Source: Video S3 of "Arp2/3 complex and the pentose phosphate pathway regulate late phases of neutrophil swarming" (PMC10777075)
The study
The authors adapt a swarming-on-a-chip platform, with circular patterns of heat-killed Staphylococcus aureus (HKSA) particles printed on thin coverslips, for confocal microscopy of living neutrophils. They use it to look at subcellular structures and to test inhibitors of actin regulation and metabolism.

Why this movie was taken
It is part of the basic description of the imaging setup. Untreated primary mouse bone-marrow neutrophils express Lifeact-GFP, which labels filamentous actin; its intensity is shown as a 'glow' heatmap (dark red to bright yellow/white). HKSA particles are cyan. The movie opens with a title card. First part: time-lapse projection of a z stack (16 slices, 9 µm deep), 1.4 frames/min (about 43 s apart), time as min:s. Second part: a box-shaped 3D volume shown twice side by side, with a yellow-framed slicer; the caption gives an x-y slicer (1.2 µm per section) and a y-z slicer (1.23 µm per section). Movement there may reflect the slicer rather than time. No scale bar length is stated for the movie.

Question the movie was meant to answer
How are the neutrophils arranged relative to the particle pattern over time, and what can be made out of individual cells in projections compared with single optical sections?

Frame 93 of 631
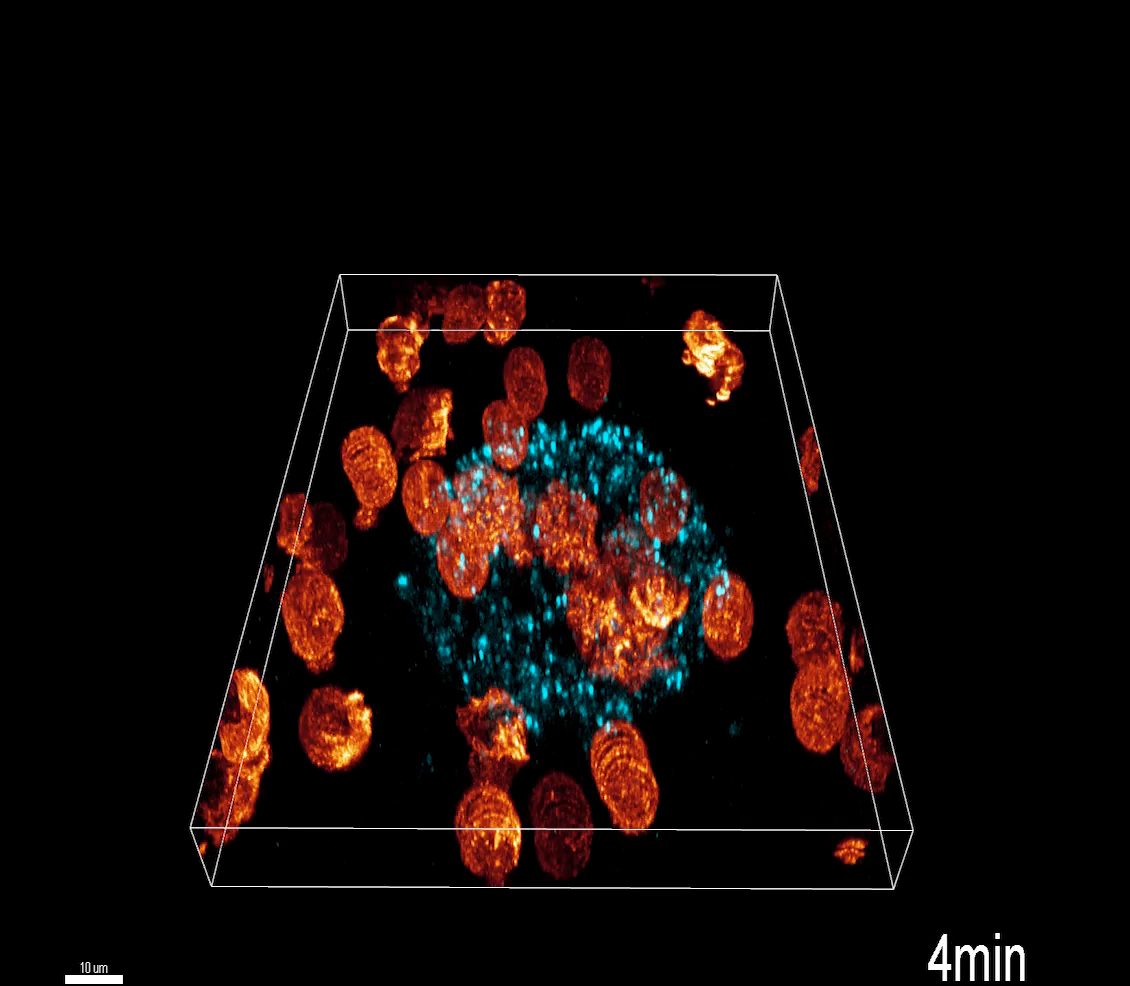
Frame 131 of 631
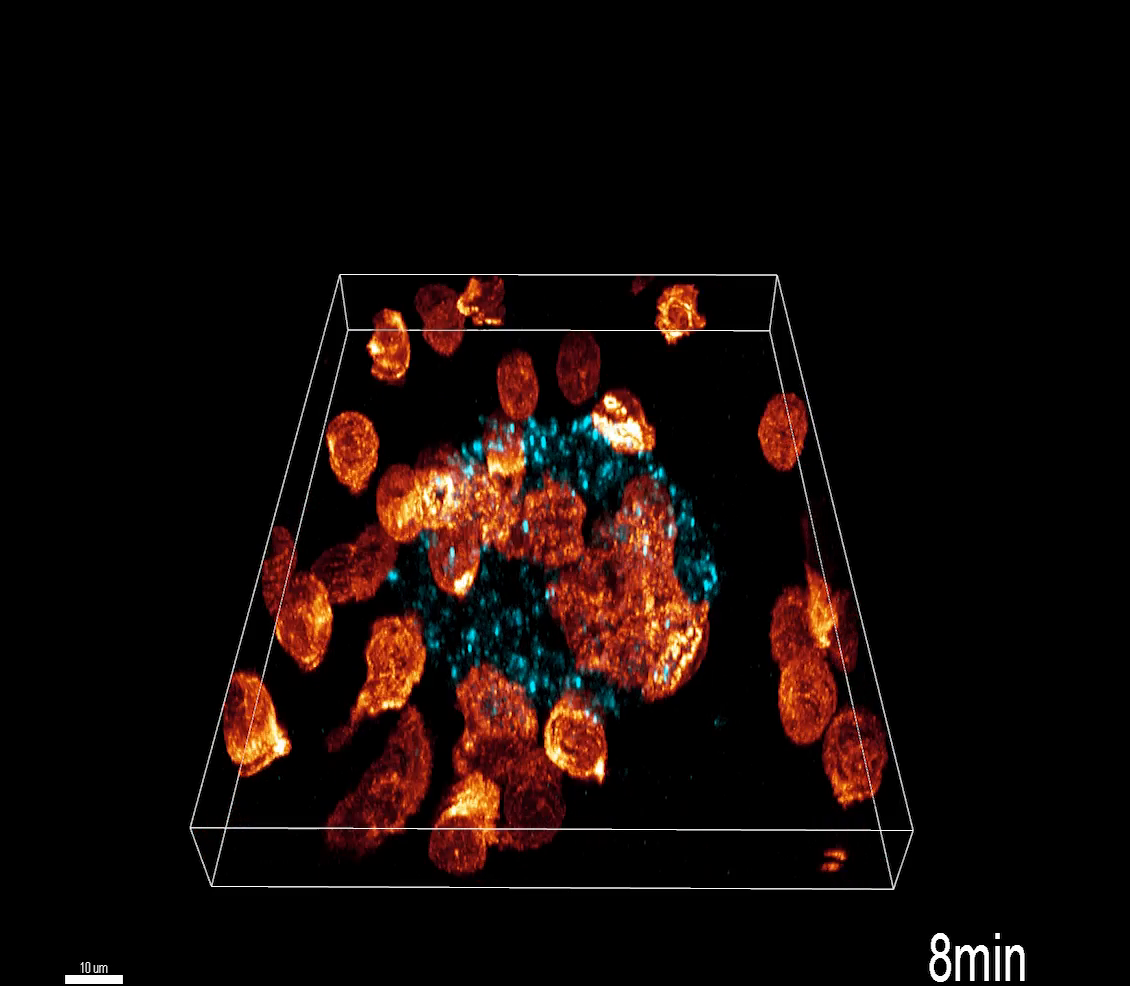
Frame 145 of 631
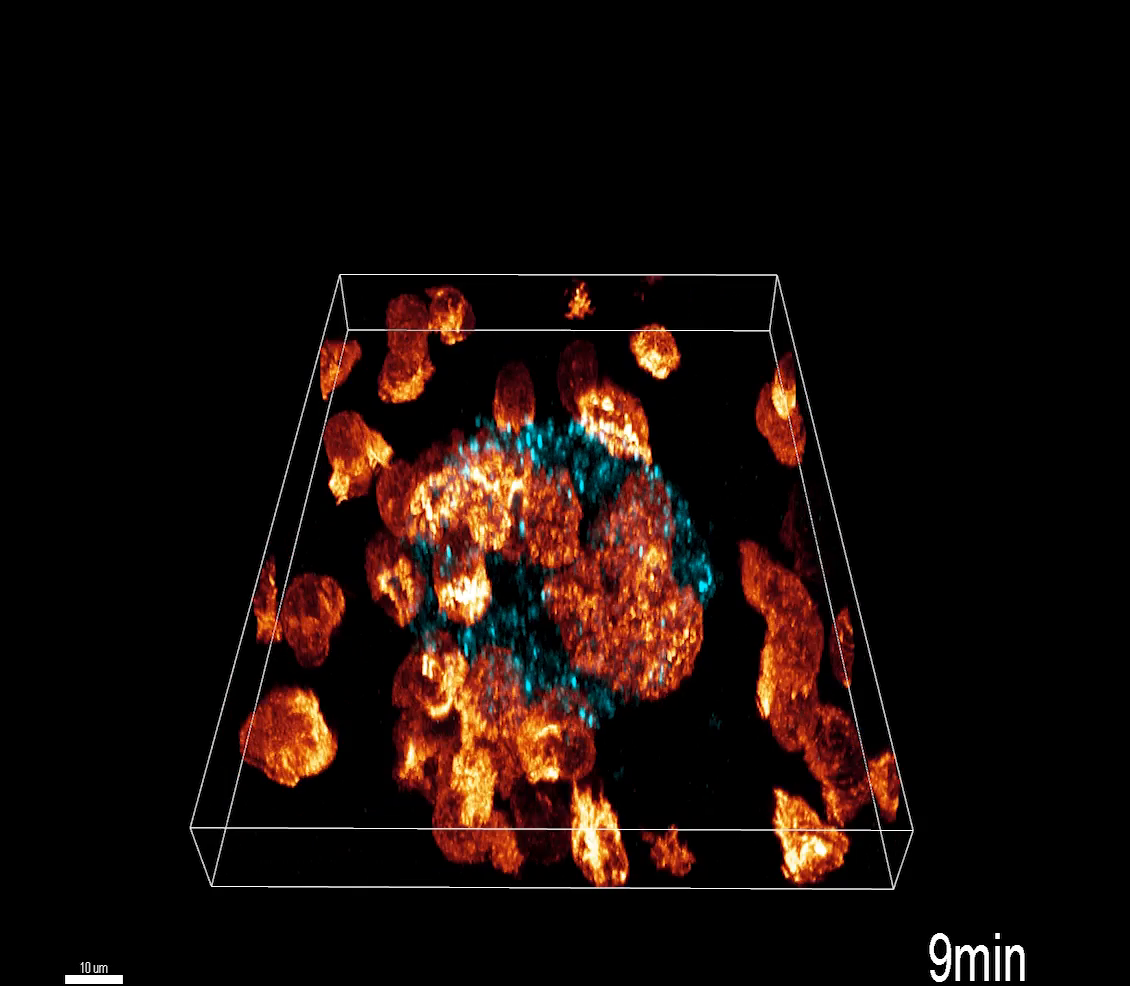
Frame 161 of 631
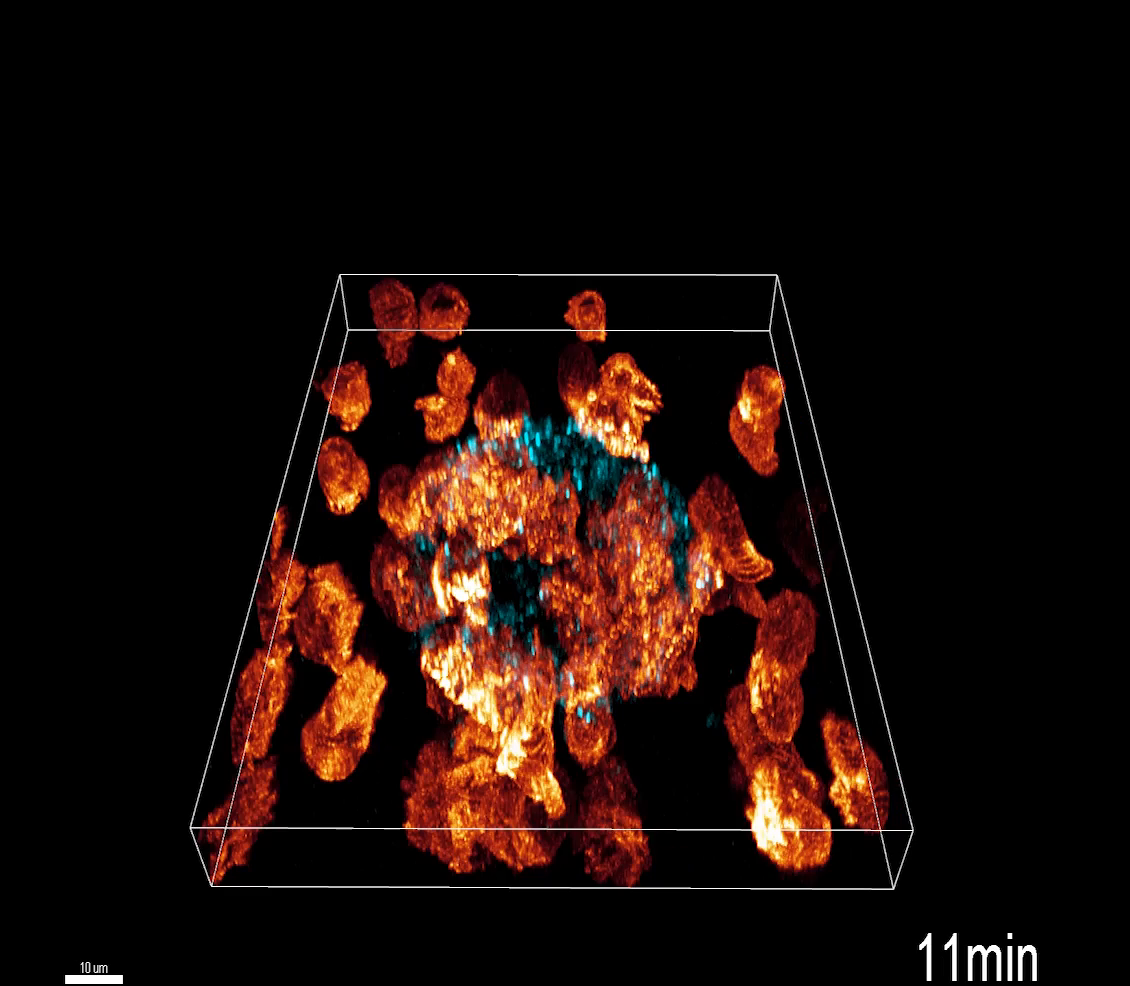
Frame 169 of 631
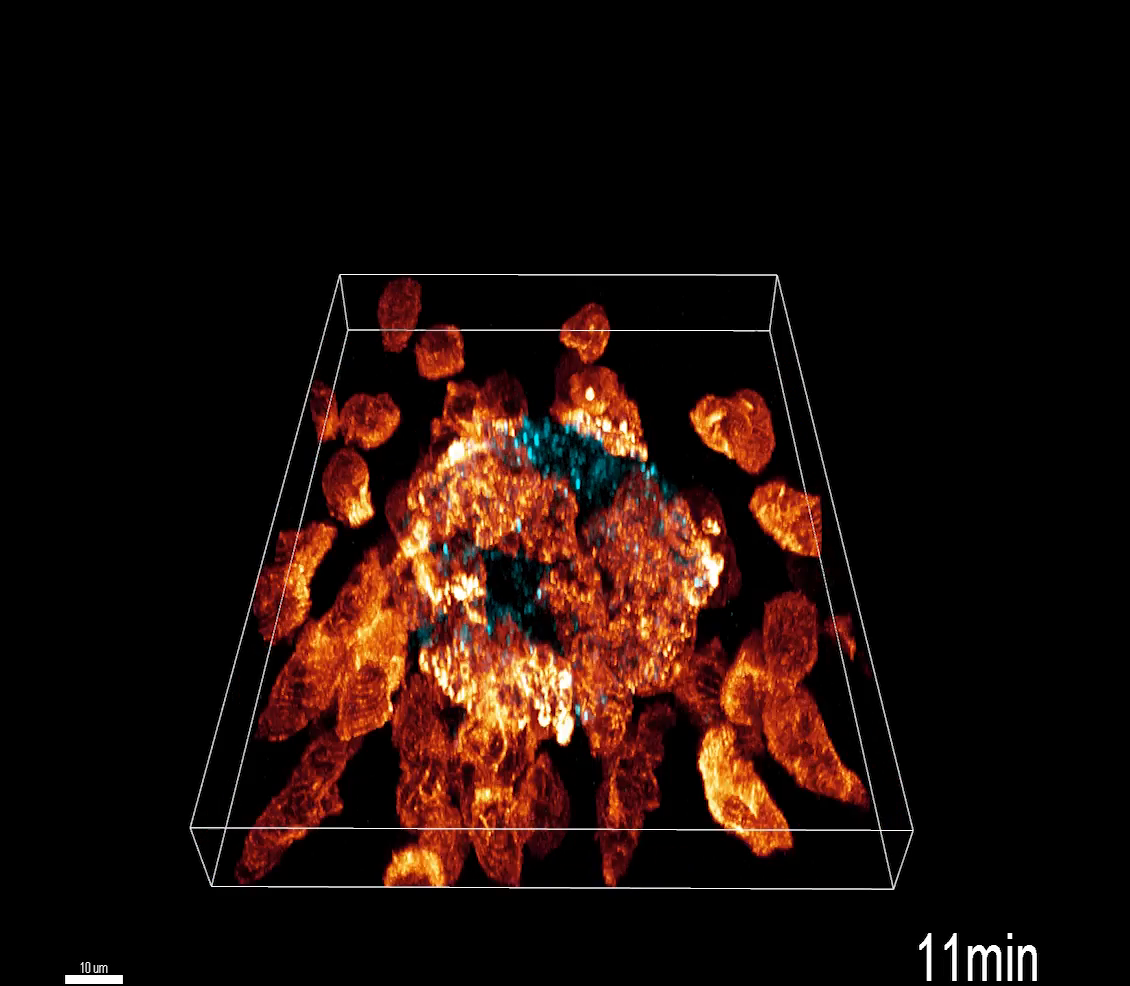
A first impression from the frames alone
The area covered first is among the last to build strong F-actin. Seen: the pioneer cluster covers its part of the disc by about 5-8 min, brightens briefly at its newest member, then stays dim. Cells reaching the rim from about 11 min become much brighter. At 21-26 min an off-centre dim zone still overlaps much of the pioneer area, and strong F-actin invades it only near 27 min. Inference: F-actin strength does not follow contact time. Pioneers may engage particles differently, latecomers may be primed by swarm signals, or later cells may slide over or replace pioneers. Stacking could add to late brightness, although the 11 min sections already show rim contacts brighter than the pioneer carpet at the base.

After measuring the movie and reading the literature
Actin brightens from disc edge inwards
In one swarm on a roughly 60 µm disc of dead bacteria, the neutrophils' actin signal became strong at the edge before the centre in 12 of 12 sectors; one early group near the centre stayed dim for about 20 minutes while an equally early group nearer the edge did not, and the cause is untested.

Neutrophils cover the printed disc in two phases: early cells spread as two carpets, upper left and centre-right, within about 4 min; a larger wave closes in from about 9 min. The reader saw the right-hand carpet stay dim in Lifeact-GFP while the rim turned white, and inferred that actin strength does not follow contact time.

Tests that came out against the finding come first. Only 1 of 2 early carpets stays dim; the left one's rim part brightens at 12-14 min with the latecomers. Over the whole disc, earlier-covered ground is not later to brighten (correlation +0.32 to -0.11 by threshold). In Video S1, on a 30 µm pattern, earlier-covered ground brightens earlier (+0.44 to +0.66). At 20 min the overlap of dim zone and early ground is no greater than rotated maps give; at 23 min it exceeds all 23.

What is seen: after perspective and drift correction the right carpet's inner part stays at 170-213 display units for over 20 min, while ground covered at 8-13 min reaches about 320-345 within 6 min. Sections at about 11 min show it dimmer than the rim at the particle plane and at mid-height, so projection is not the cause then. Strong signal appears at the rim before the core in 12 of 12 sectors at three thresholds, including 7 where the core was covered first. The order holds within early and within late ground. So in this swarm position explains more than arrival, and contact time alone does not set brightness; that part of the inference stands. Pioneer identity as the cause is not supported.

How far it extends: one swarm measured. Fig. 6A shows another with a bright rim and dim centre at 20 min in bottom planes, by eye. S1 does not clearly repeat it: rim first in 5 of 8 sectors, with radius confounded by arrival. The order may need a large disc; that is a guess.

Untested is the cause. Newcomers may wedge in, replace or stimulate cells; Fig. S4 shows one early cell pushed out. More particles at the rim, weak expression or thin spreading of the right carpet, and display saturation remain possible. The movie offers no separate labels for early and late cells, no second label and no late sections.

The paper, in the passages and figures opened (1, 5, 6, 7, S1, S3, S4), does not discuss this, though Fig. 6A pictures it. Searches of titles and abstracts found no report. Two-colour staged addition with base-plane sections throughout would decide.

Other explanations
1. Pioneers as such respond differently (about 0.12). For: 1 of 2 early clusters stays dim 20 min; dim-zone overlap at 23 min exceeds all 23 rotations. Against: the other early cluster brightens with the rim; S1 opposite; overlap at 20 min not exceptional.
2. These right-cluster cells have low Lifeact expression or are thinly spread (about 0.15). For: mid-height cortex also dim. Against: does not give rim-before-core in 12 of 12 sectors. Not separable without a second label.
3. More particles at the rim (about 0.13). For: cyan signal at t0 22 in the centre to 51 at the rim; 24.8 under the right-cluster core against 34.7 and 32.4 at the same radius. Against: beta -0.10 beside radius -0.55, but the two are partly collinear, so not excluded.
4. Projection stacking or saturation (about 0.05). For: late frames are projections and near-white; no late sections. Against: sections at about 11 min and Fig. 6A bottom planes show the ring.
5. Drift: corrected; overlap persists.

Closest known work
Nearest opened: PMC10777075 (source): Fig. 6A pictures a bright rim and dim centre; left as new is only the measurement that rim precedes core in 12 of 12 sectors of this one swarm whatever was covered first.
PMC8298094 (opened, passages): pioneer neutrophils in zebrafish swarms are rounded, non-motile and release chromatin; same idea that pioneers differ; no F-actin timing in the passages returned.
PMC12111861 (opened, passages): review of actin waves inside single macrophages in frustrated phagocytosis (minutes, 2.4 µm/min); differs in scale, multicellular here over about 15 min.
PMC12307229 (abstract only): compression triggers a central F-actin pool in leukocytes; possible mechanism, untested here.
PMC7372224 (abstract only): mutual reinforcement of swarm signalling; no F-actin timing in the abstract.

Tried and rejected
'Earliest ground brightens last' as a general rule: rejected in S3 (correlations +0.32 to -0.11 by threshold; 1 of 2 early clusters) and opposite in S1 (+0.44 to +0.66). Rim-to-core order as a rule for all patterns: not supported in S1 (5 of 8 sectors). Drift: corrected. Projection as sole cause at 11 min: rejected by sections. Particle density: weak in regression, not excluded. Rotation null run: dim overlap not exceptional at 20 min, exceptional at 23 min. Detection control: the same measure picks up the visible bright rim and, in S1, a positive arrival effect. Fig. 6A compared by eye only.

